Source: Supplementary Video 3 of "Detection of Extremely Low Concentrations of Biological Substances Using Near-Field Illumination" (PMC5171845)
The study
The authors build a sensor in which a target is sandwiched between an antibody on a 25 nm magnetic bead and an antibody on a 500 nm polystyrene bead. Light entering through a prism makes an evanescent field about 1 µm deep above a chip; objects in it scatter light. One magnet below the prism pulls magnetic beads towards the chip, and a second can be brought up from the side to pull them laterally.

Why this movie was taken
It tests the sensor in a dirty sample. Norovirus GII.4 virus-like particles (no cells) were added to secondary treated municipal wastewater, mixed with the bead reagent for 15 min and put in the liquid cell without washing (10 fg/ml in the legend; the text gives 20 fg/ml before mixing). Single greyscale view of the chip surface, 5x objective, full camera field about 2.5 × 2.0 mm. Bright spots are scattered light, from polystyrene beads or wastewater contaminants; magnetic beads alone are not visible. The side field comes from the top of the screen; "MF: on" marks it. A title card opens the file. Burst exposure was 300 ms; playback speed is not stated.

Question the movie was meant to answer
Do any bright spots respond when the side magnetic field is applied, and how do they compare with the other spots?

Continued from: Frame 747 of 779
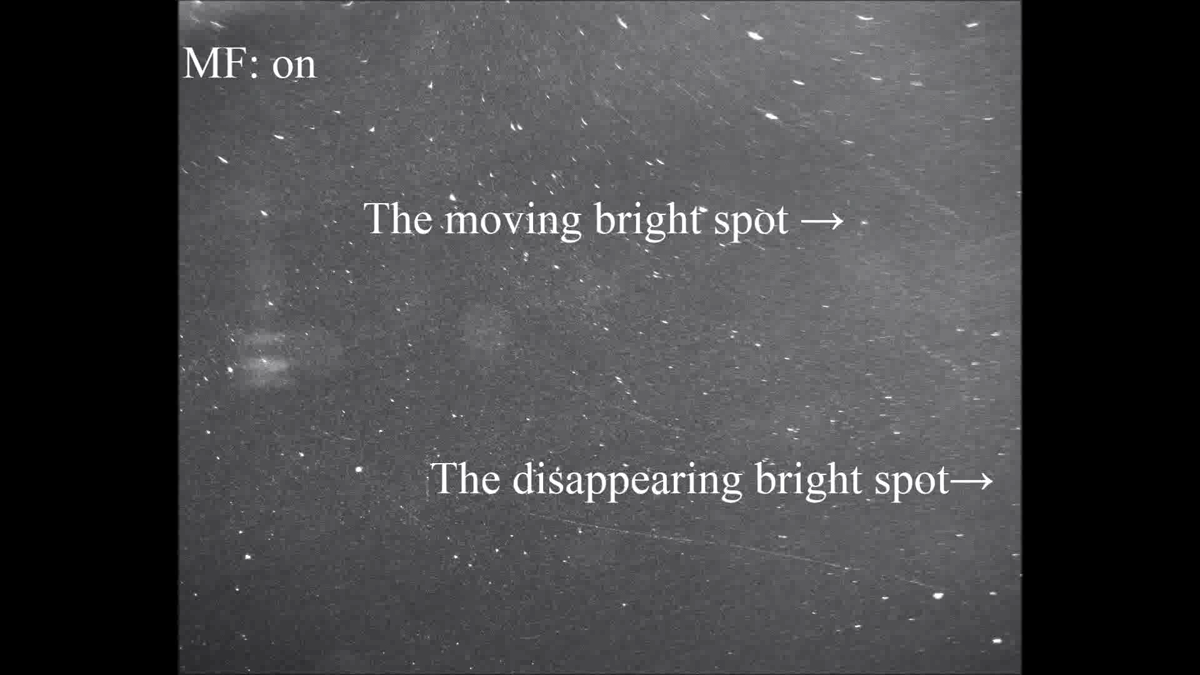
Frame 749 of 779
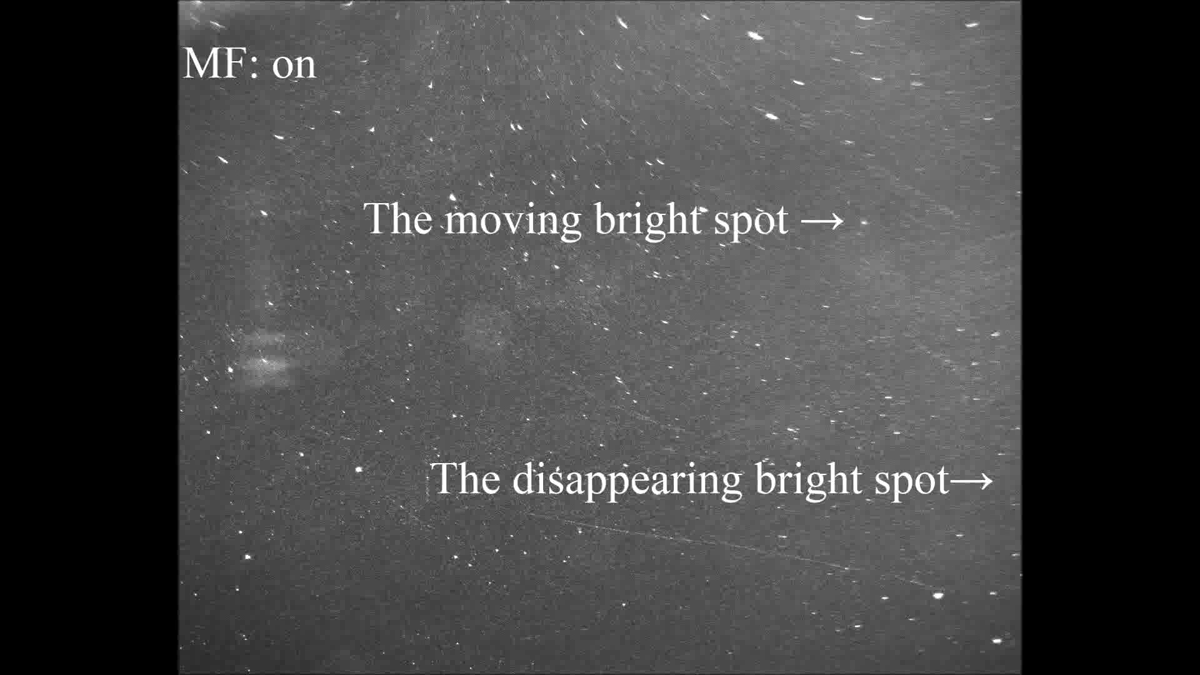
The travelling scatterer dims sharply over these two frames, to about a third of its brightness, so it is losing its coupling to the evanescent field while "MF: on" is still shown. Its position hardly changes between the two frames, and the bright fixed neighbour and the rest of the field keep theirs, so the fall is particular to this body. It has dimmed and recovered before, and a small rise above the chip or a turn of an uneven clump would do it; one dip cannot yet be called a loss.

The disappearing site stays empty.

These two frames span the change from one recorded image to the next, so they give a single step and no speed. The direction of the pull has to be read from the longer run, not from here.

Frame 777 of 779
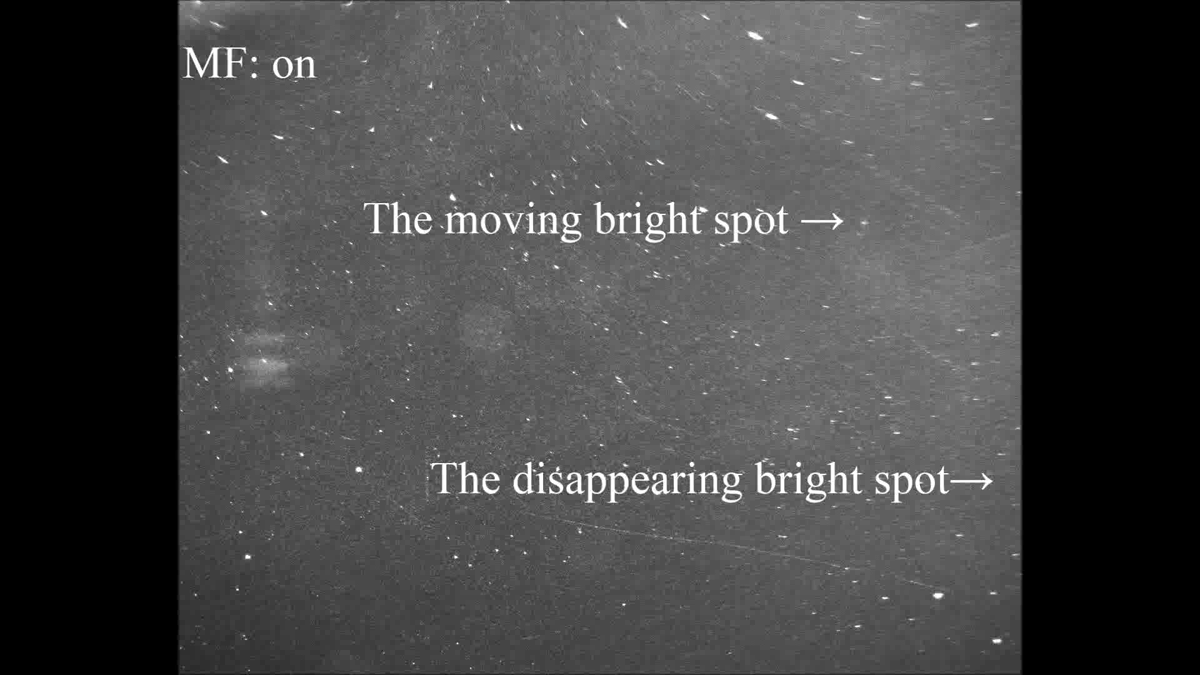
The travelling scatterer is lost from the evanescent layer and does not return: it is a trace at first, gone by about frame 755, and its path stays dark to the end while "MF: on" is shown. A body still being drawn along, but lifted a micrometre or two above the chip, would be lost in this way, so its fate beyond this point is unknown. The bright body beside the moving arrow keeps its place as a fixed neighbour, and the disappearing site stays empty.

Both marked bodies therefore behave differently under "on" and "off": one lights up and runs toward the side magnet only after the switch, and the other is lost at the switch and never recovers. The run is the stronger evidence, because diffusion would not keep one direction and the other scatterers stay put. The loss is weaker, because that body already flickered under "off" and some unmarked bodies also dim or blink without travelling.

Two responders among hundreds of scatterers fits the tiny capsid dose. The run makes magnetic tagging probable for one of them, but nonspecific bridging of a magnetic bead to a scatterer would look the same, so these frames do not establish the capsid link.

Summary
Norovirus capsids should bridge a magnetic bead, which gives pull, to a polystyrene bead, which scatters light. The lower magnet should draw complexes into the roughly 1 µm evanescent layer, and the side magnet should then move them. Times are frame numbers, because playback speed is unknown. The movie shows one recording several times. The unmarked full view (frames 91–195) matches the replay from the moment the side field comes on; the two enlarged, double-speed clips (257–375 and 437–529) start before it. In the replay (591–779) the mark changes from "off" to "on" at about frame 675. The disappearing scatterer flickers in place under "off", drops to a trace at the switch and never recovers. The moving scatterer is dark under "off", lights up after the switch and runs toward the side magnet before it is lost by about 755. In the enlarged clip that run covers about 22 µm between frames 317 and 341, or some 34 µm with a faint early trace. Nearly all of some 330 other scatterers stay put.

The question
Yes, two bright spots respond. One travels toward the side magnet only with the field on, 5–6 µm per recorded image, while fixed neighbours stay within about half a micrometre. That is too far and too steady for diffusion, so magnetic tagging is probable. The other is lost in step with the switch, without a trail. This is weaker evidence, because it was already flickering, though it recovered from those dips and not from the last. The other spots differ mainly in keeping their places; most also keep their brightness, as untagged or stuck bodies should. A few unmarked ones blink, dim or light up without travelling. A local current cannot be wholly excluded, since stuck neighbours do not report flow, and the capsid link is inferred, not shown.

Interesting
First, the moving body flickers strongly as it runs (317–341). It may be bobbing in height, or be an uneven clump rolling. If each image is one 300 ms exposure, its speed is near 20 µm/s and the drag near 90 fN, probably more than one 25 nm bead could supply, so it may carry many. The path is clear; the speed and cause are guesses. Timed images with tracking, at several magnet distances, would give the force and bead load.

Second, some unmarked bodies change brightness in place. One site blinks repeatedly in the enlarged clip (297–375), and in the replay another starts blinking from about 689 while one bright body dims to about a quarter by 733. Such bodies could mimic a disappearing spot, so direction is the safer signature. Automated counts of losses and directed runs, field off and on, in capsid-free wastewater with the same beads, would give the false-positive rate.

Third, most bodies never moved. Wastewater organics may glue beads, perhaps including true complexes, to the chip and hide capsids. The stillness is clear, but adhesion is a guess. Comparing clean buffer, a blocked or surfactant-treated chip, and known bead-capsid complexes under stronger pull would test it.

